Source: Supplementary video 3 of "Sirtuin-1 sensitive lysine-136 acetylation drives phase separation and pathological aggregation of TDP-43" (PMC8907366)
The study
TDP-43 is an RNA-binding protein found in the lesions of patients with amyotrophic lateral sclerosis and frontotemporal lobar degeneration. The authors ask how acetylation of particular lysines affects its location, RNA binding and physical state, using point mutants and site-specific incorporation of acetyl-lysine in cultured human cells.

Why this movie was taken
It is part of the live-cell description of one mutant, K136Q, in which lysine 136 (in the first RNA recognition motif) is replaced by glutamine to imitate acetylation. HEK293E cells were transfected with EGFP-tagged K136Q TDP-43 and filmed from 48 h after transfection at 37 °C and 5% CO2. Single panel, shown in grey: brightness is EGFP fluorescence, so it reports where the tagged protein is. There is no second marker. The supplement states one image every 2 min for 1 h; the file has 24 frames, fewer than that implies, so exact timing is uncertain. No clock or scale bar is visible in the first and last frames.

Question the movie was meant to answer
How is the tagged mutant protein distributed in living cells, and does that distribution change over time?

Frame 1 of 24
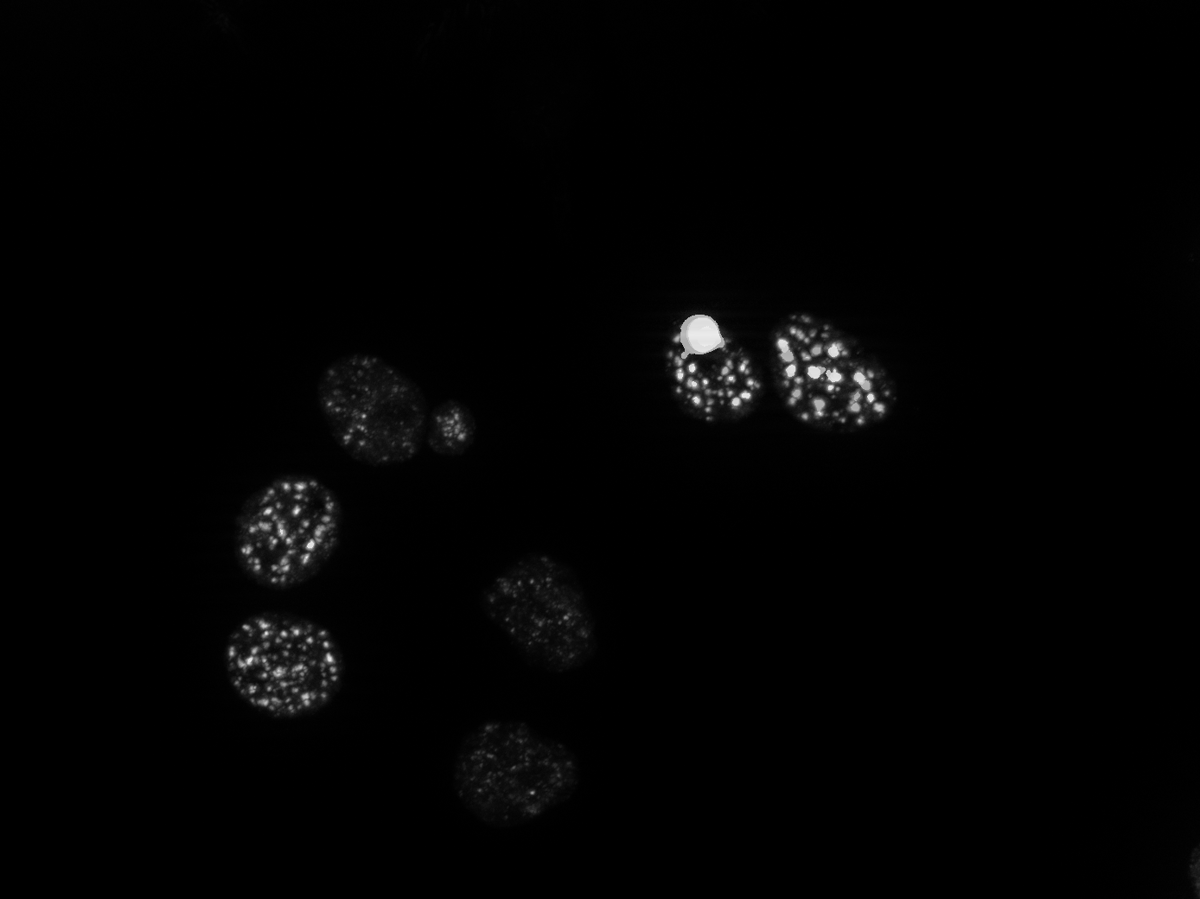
TDP-43 normally shuttles but resides mostly in the nucleus, where its two RNA recognition motifs bind UG-rich transcripts and help control splicing, while its disordered C-terminal tail makes weak self-contacts. In other work, RNA binding keeps the protein dispersed, and mutants that bind RNA poorly condense in the nucleus. The K136Q change removes a positive charge from the first motif, so it probably weakens RNA contacts and tips the balance toward self-association. The movie asks where this mutant sits and whether its assemblies stay put, fuse or grow.

Two days after transfection, the mutant is already condensed. In every expressing cell, EGFP-TDP-43 is confined to an oval territory, almost certainly the nucleus though no marker confirms it, with little signal in the surrounding cytoplasm. Dim cells hold fine specks, whereas brighter cells hold larger, roughly round foci, as expected if condensation rises with protein concentration. Dark gaps between foci may be nucleoli. One cell also carries a single huge, rounded body at the nuclear edge, with small foci touching it; it could be a coalesced condensate or a more solid aggregate, and its saturated signal hides any internal structure. Whether it lies inside or outside the nucleus, and whether any focus is liquid, cannot be told from one frame.

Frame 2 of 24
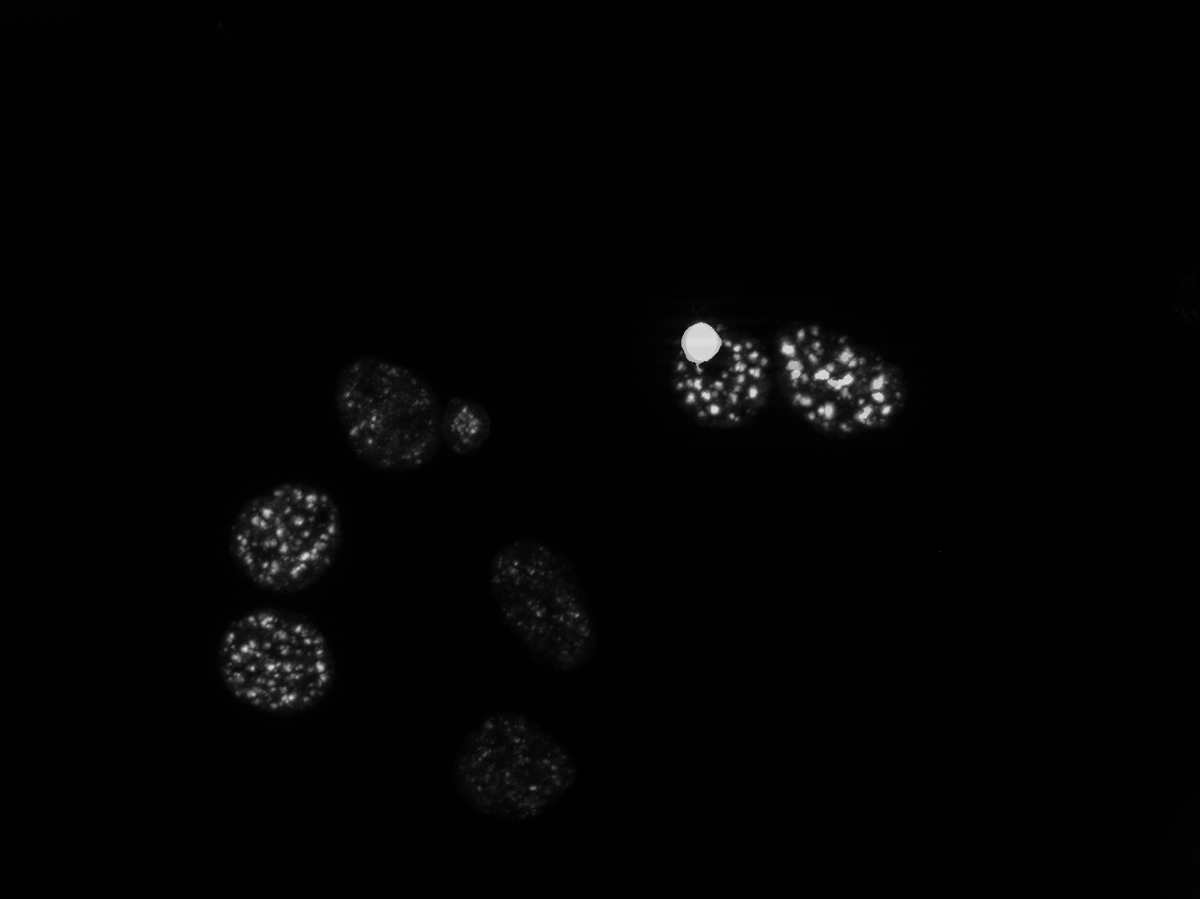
The mutant protein stays condensed and nuclear, but its foci are rearranging. The nuclei shift in different directions, and one dim nucleus looks narrower, so the cells themselves are moving or turning rather than the whole field drifting. This carries the foci along and makes most of them hard to match one to one.

In the brightest nucleus, central foci that were separate or barely touching now include an elongated, bent body. This could be neighbours making contact and starting to merge, but overlap in depth would look similar, and the body has not rounded up.

The giant body now has a smoother outline. Its side bulge is smaller, and a thin neck points into the nucleus, where a small focus was attached before. A deformable body pulled round by surface tension, perhaps absorbing that focus, would look like this; so would a stiff aggregate that had rotated. The dark gap beside it persists, consistent with a nucleolus or another region that excludes the protein.

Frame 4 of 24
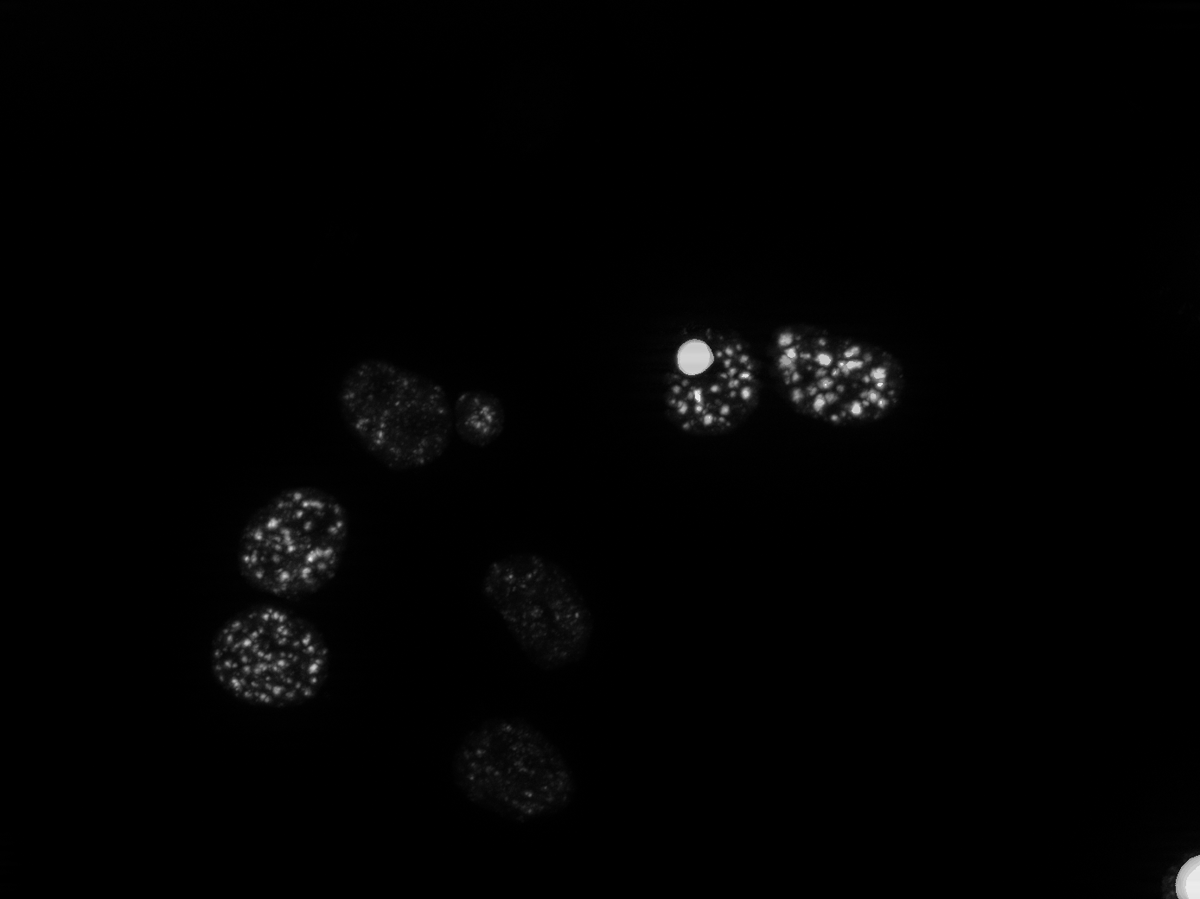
The giant body changes shape like something soft and cohesive, though this does not prove it is liquid. Its thin neck shortens to a nub and then disappears, leaving a rounder outline with one blunt corner toward the neighbouring nucleus. Surface tension drawing the neck in would do this; so would the neck snapping or turning out of focus. The body gains no size: its projected area falls by about a sixth over these frames. Turning of a body that is not a sphere, or less smearing by movement, explains this better than loss of protein, and there is no sign that it grew by absorbing the neck. Fine specks now appear beyond its outer side, making a position inside the nucleus, or over it, more likely than one beside it.

In the brightest nucleus, the bent central body does not round into one drop; that region now shows a compact focus beside smaller ones. This weakens my earlier suggestion of merging and favours brief contact or overlap in depth as the nucleus turns.

A second saturated, round-edged object with faint specks beside it enters at the field's edge, probably another strongly expressing cell carrying a large assembly. Elsewhere the mutant stays nuclear and punctate as nuclei shift and reshape.

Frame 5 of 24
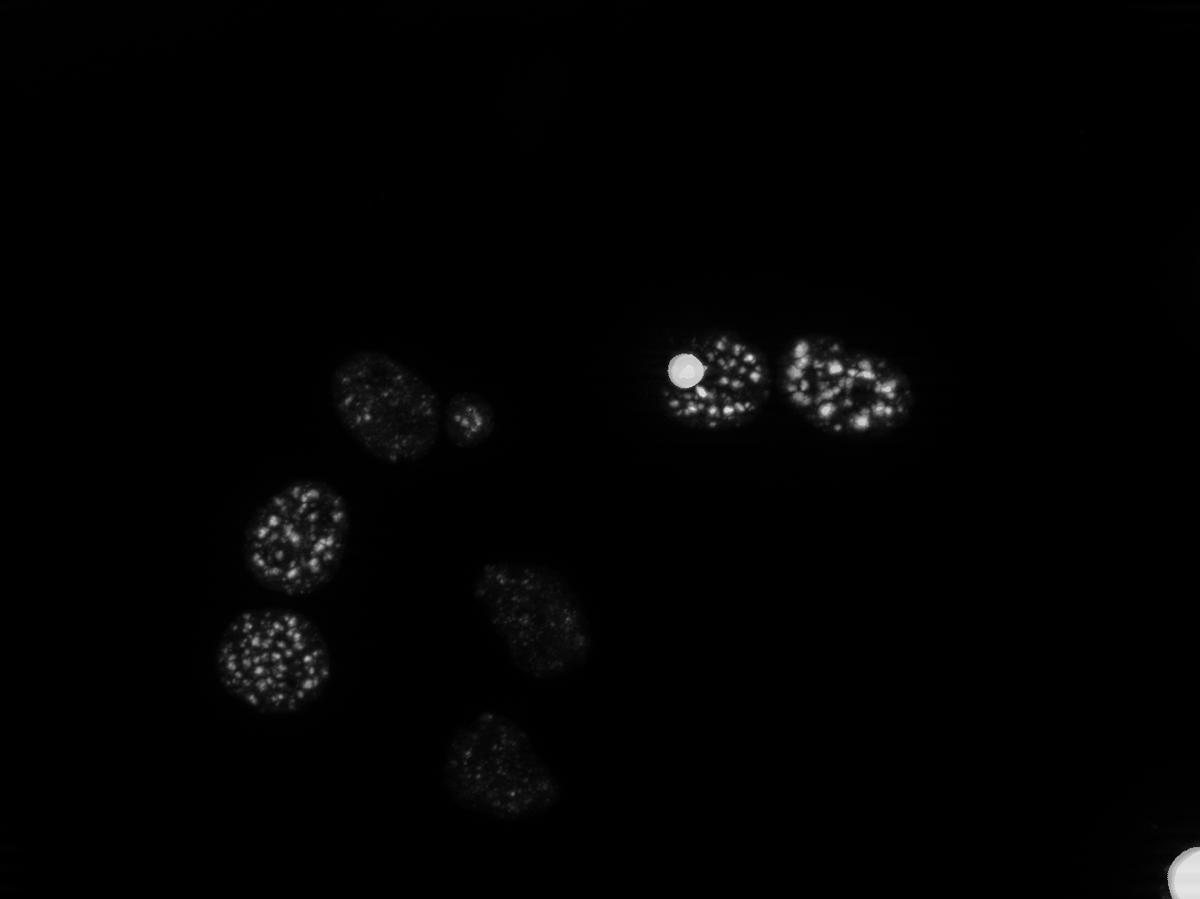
The giant body and the rest of its nucleus are changing position relative to each other. The body now sits at the side margin, the nucleus looks broader, and the surrounding foci have a new arrangement, as expected if the nucleus turned and deformed. A bright, elongated focus that lay well clear of the body now sits beside its rim. This could be an approach before fusion, but tilting in depth would also shorten the apparent gap, and the two have not merged. The body's size is essentially unchanged, so it shows no measurable uptake of protein.

The pointed tip on the body's inward side is probably the blunt corner that already faced the neighbouring nucleus, not the lost neck coming back: the neck had pointed another way, into the middle of its own nucleus. A corner that persists from frame to frame is not what a freely relaxing drop would keep, so the body may be stiff there, or held by a small focus or an attachment.

In the adjacent bright nucleus, foci line up around enlarged dark spaces, possibly nucleoli brought into view. All the nuclei remain punctate, with no visible dispersal or export of the mutant.

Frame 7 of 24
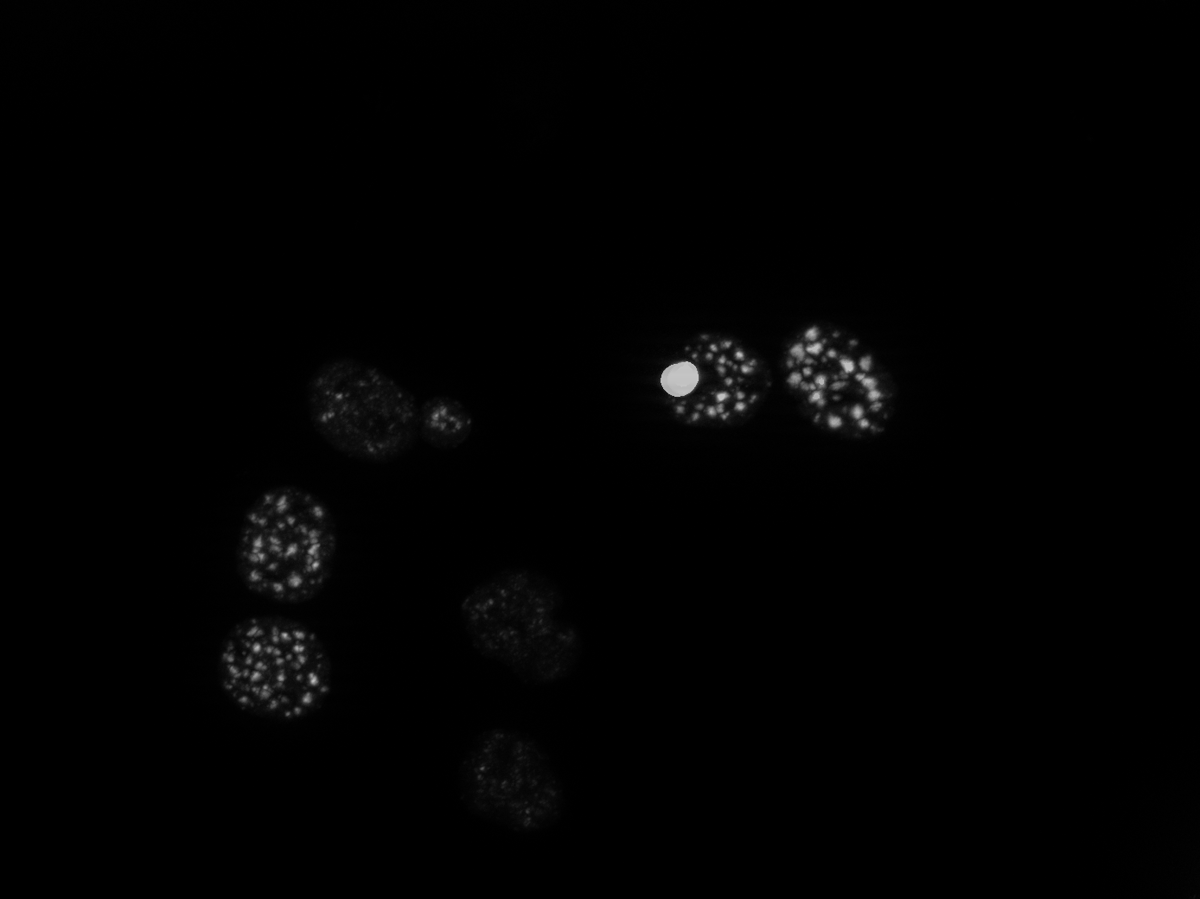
The mutant's foci stay discrete while moving nuclei shuffle them. The bright, elongated focus I flagged as possibly approaching the giant body does not visibly fuse: a focus that is probably the same one lies progressively farther from the rim, favouring a passing alignment in a turning nucleus. That cannot exclude fusion if the original was absorbed and a neighbour took its place.

The giant body loses its inward tip and turns from nearly round to slightly oval. It could be deforming or rotating, but its offset double outline suggests movement during acquisition, so the small apparent size gain is not evidence of growth. It now bulges past the line of the nuclear edge with no specks beyond it, weakening my earlier case for a position inside the nucleus; it may distend the envelope or press on it from the cytoplasm.

The neighbouring bright nucleus narrows and reorients, its foci better separated. One dim nucleus becomes notched, showing how strongly nuclei deform without the mutant dispersing or leaving. The other large assembly moves out of the field.

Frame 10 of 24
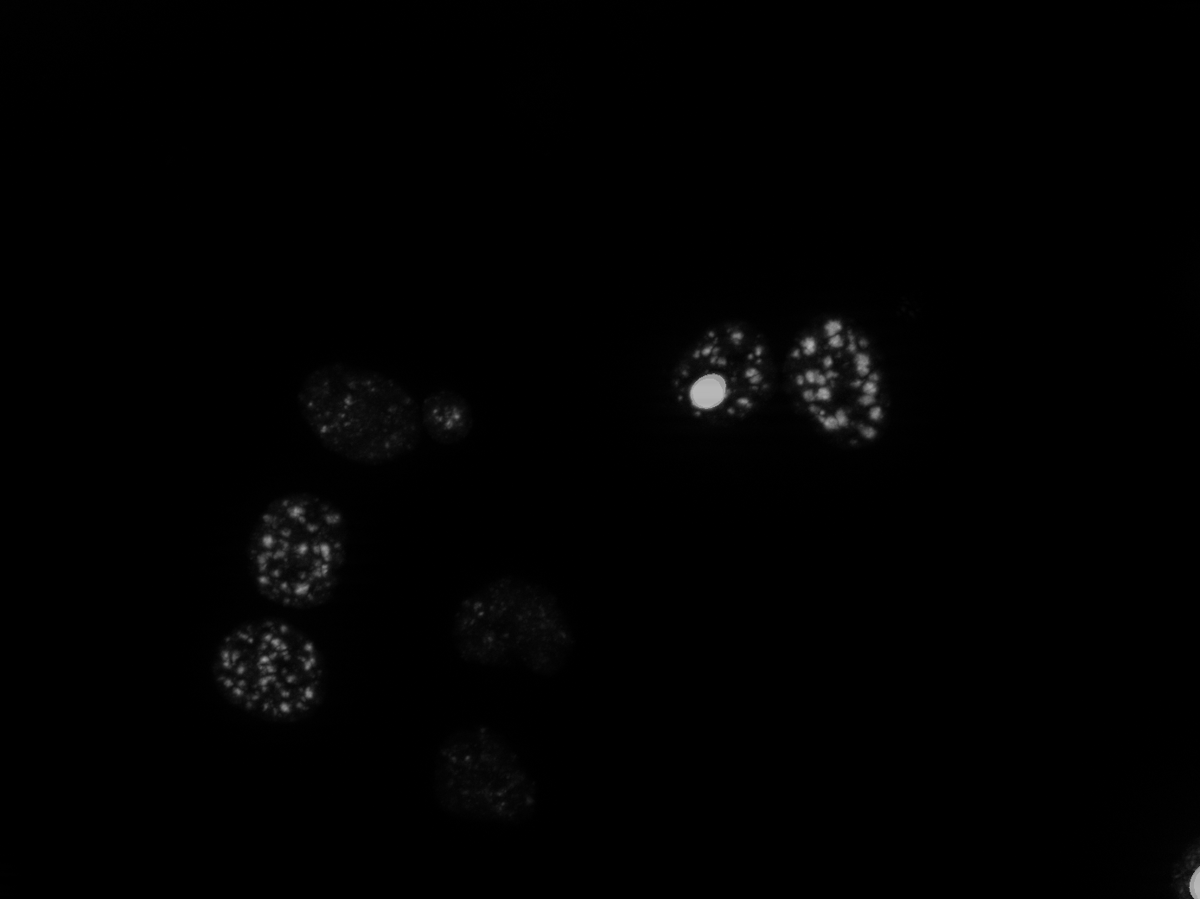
The nucleus carrying the giant body is turning or tilting, and the body swings from bulging past its margin to lying within the ring of foci. Specks appear on its outer side, until by now they flank it nearly all round. This reverses my last reading and again favours a position inside the nucleus, although a body pressed against its upper or lower face would project the same way. The body stays compact, alternating between rounder and slightly oval without lasting growth, and no focus visibly enters it.

The rest of this nucleus starts to lose signal faster than the other cells. Outside the body its mean falls by nearly 40% over these frames, against 13 to 20% in the other large nuclei. Bleaching would explain the shared part; the excess could be foci tilting out of focus or protein passing into the body.

In the neighbouring nucleus, which reshapes from an oval toward a wedge, foci crowd into lobed clusters instead of rounding into single drops. Touching foci do not readily coalesce here, perhaps because they are viscous, tethered or separated in depth. The dim notched nucleus becomes kidney-shaped, still punctate. The second large assembly re-enters the field with specks around it, so this giant-body-plus-foci state is not unique to one cell.

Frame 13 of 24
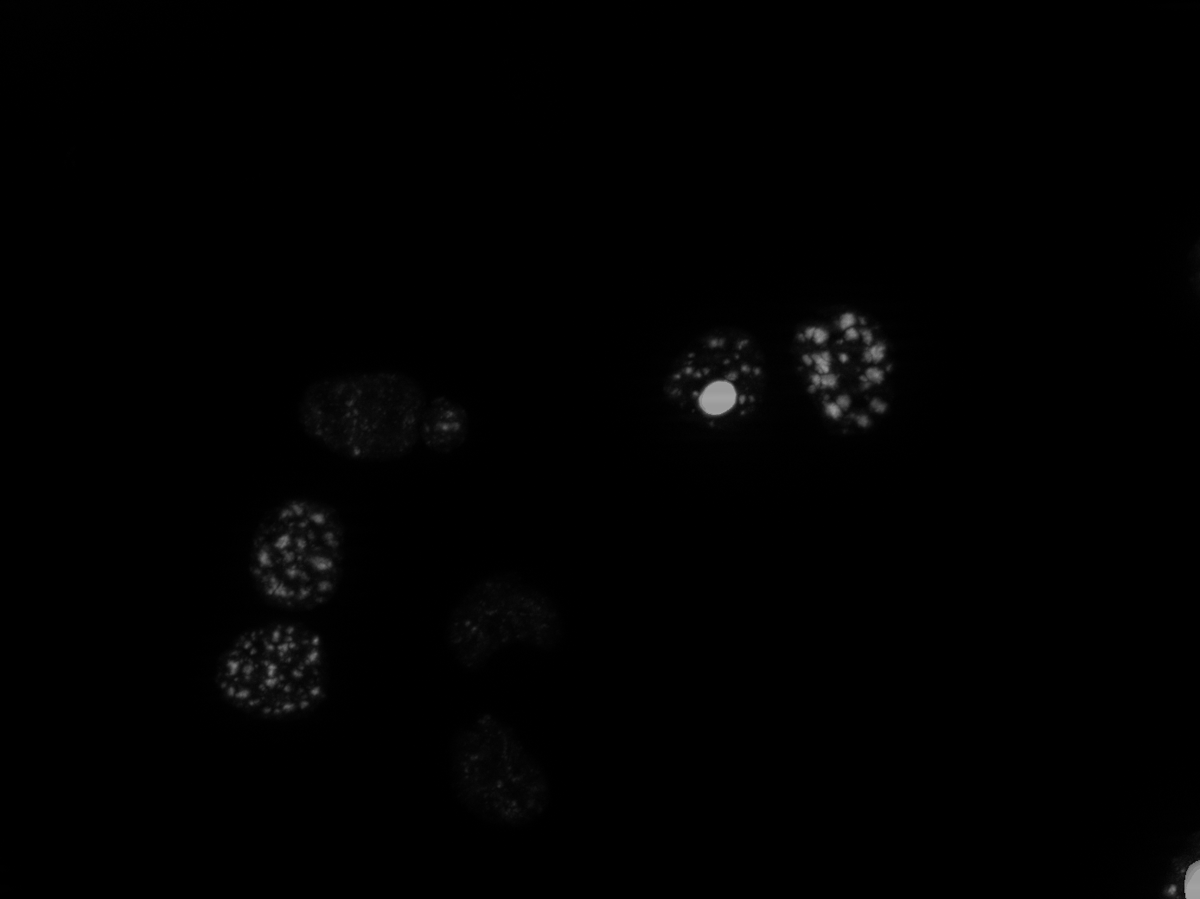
The small foci sharing a nucleus with the giant body keep fading ahead of the rest: signal outside the body drops by about a third over these frames, while the neighbouring nucleus loses only a few per cent. The body stays a discrete unit as this nucleus reshapes, shifting from one side of it to the middle of its lower margin. Foci spread in an arc over its inner side and a few specks persist along its outer edge, which keeps a position inside the nucleus the better reading. It passes from slightly angular to a smooth oval with no clear growth. A small focus now sits against its inner rim without merging, so contact alone has not led to visible uptake, though the two may be at different depths.

In the neighbouring nucleus, foci gather into fewer, coarser clusters around a widening dark centre. This could be slow coarsening, but the clusters stay lobed and regroup as the nucleus turns, so crowding or a change of focal plane could explain it as well.

The kidney-shaped nucleus indents further into a crescent, yet its specks remain nuclear. Mechanical deformation on this scale causes no visible dispersal or export of the mutant.

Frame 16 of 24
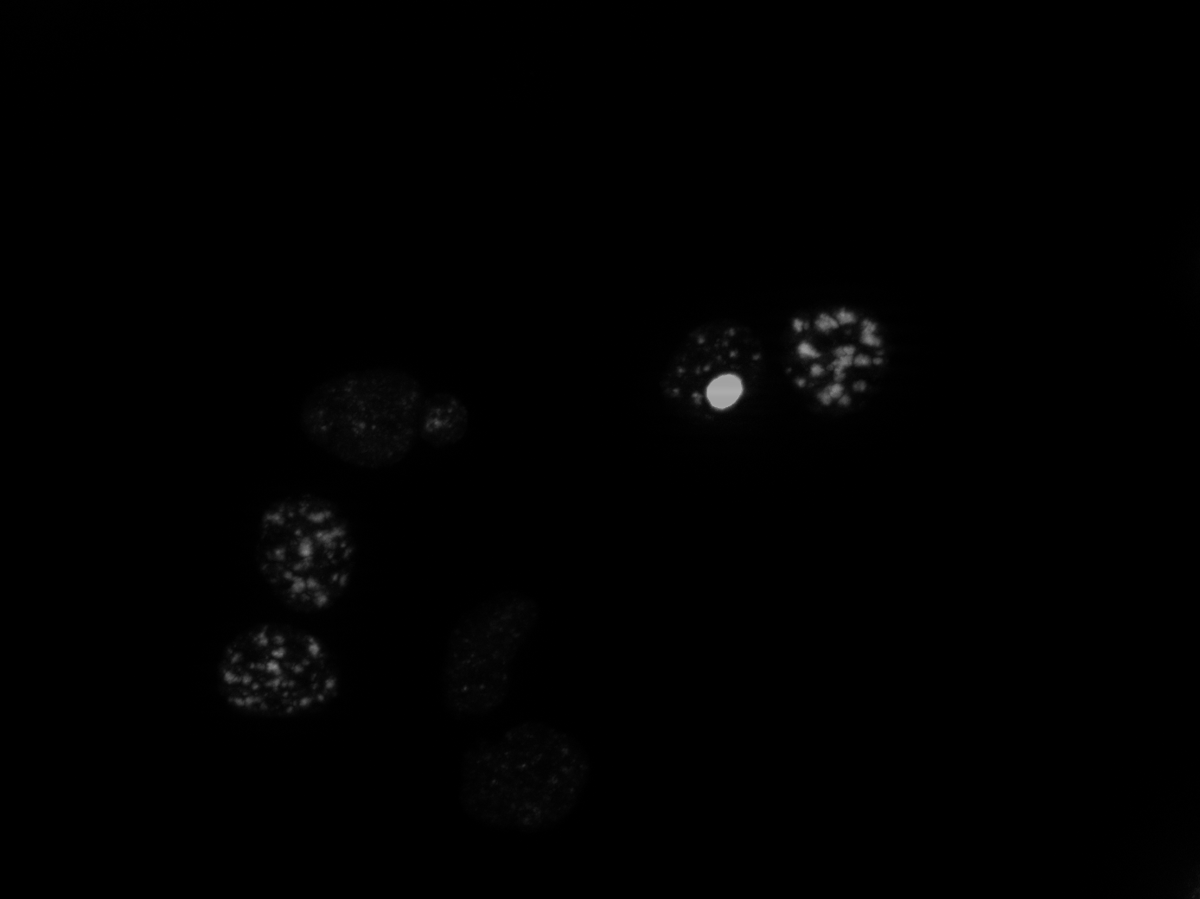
The foci around the giant body become sparser and fainter: signal outside the body falls by about 30%, while the neighbouring nucleus and the other two bright nuclei lose less than 10%, so general bleaching or a field-wide loss of focus is a poor explanation for the excess. The giant body could be drawing protein from smaller foci, by contact or through the dilute pool, but it shows no clear growth, and its saturated signal would hide added protein. Tilting of this nucleus, carrying foci out of the focal plane, could also contribute: the body shifts toward the neighbour-facing margin, and the specks on that flank drop from view. The focus that lay against its inner rim is no longer identifiable, but no merger is visible.

In the neighbouring nucleus, which rounds up, a branched cluster now fills the dark centre, and the clusters still do not round into drops. Rotation could bring such a mass into view. Yet the texture also coarsens a little in all three bright nuclei, so slow clustering of the mutant remains possible.

The crescent nucleus straightens into a narrow bean and the dim one below it broadens, so these deformations are at least partly reversible, again without visible export of the mutant.

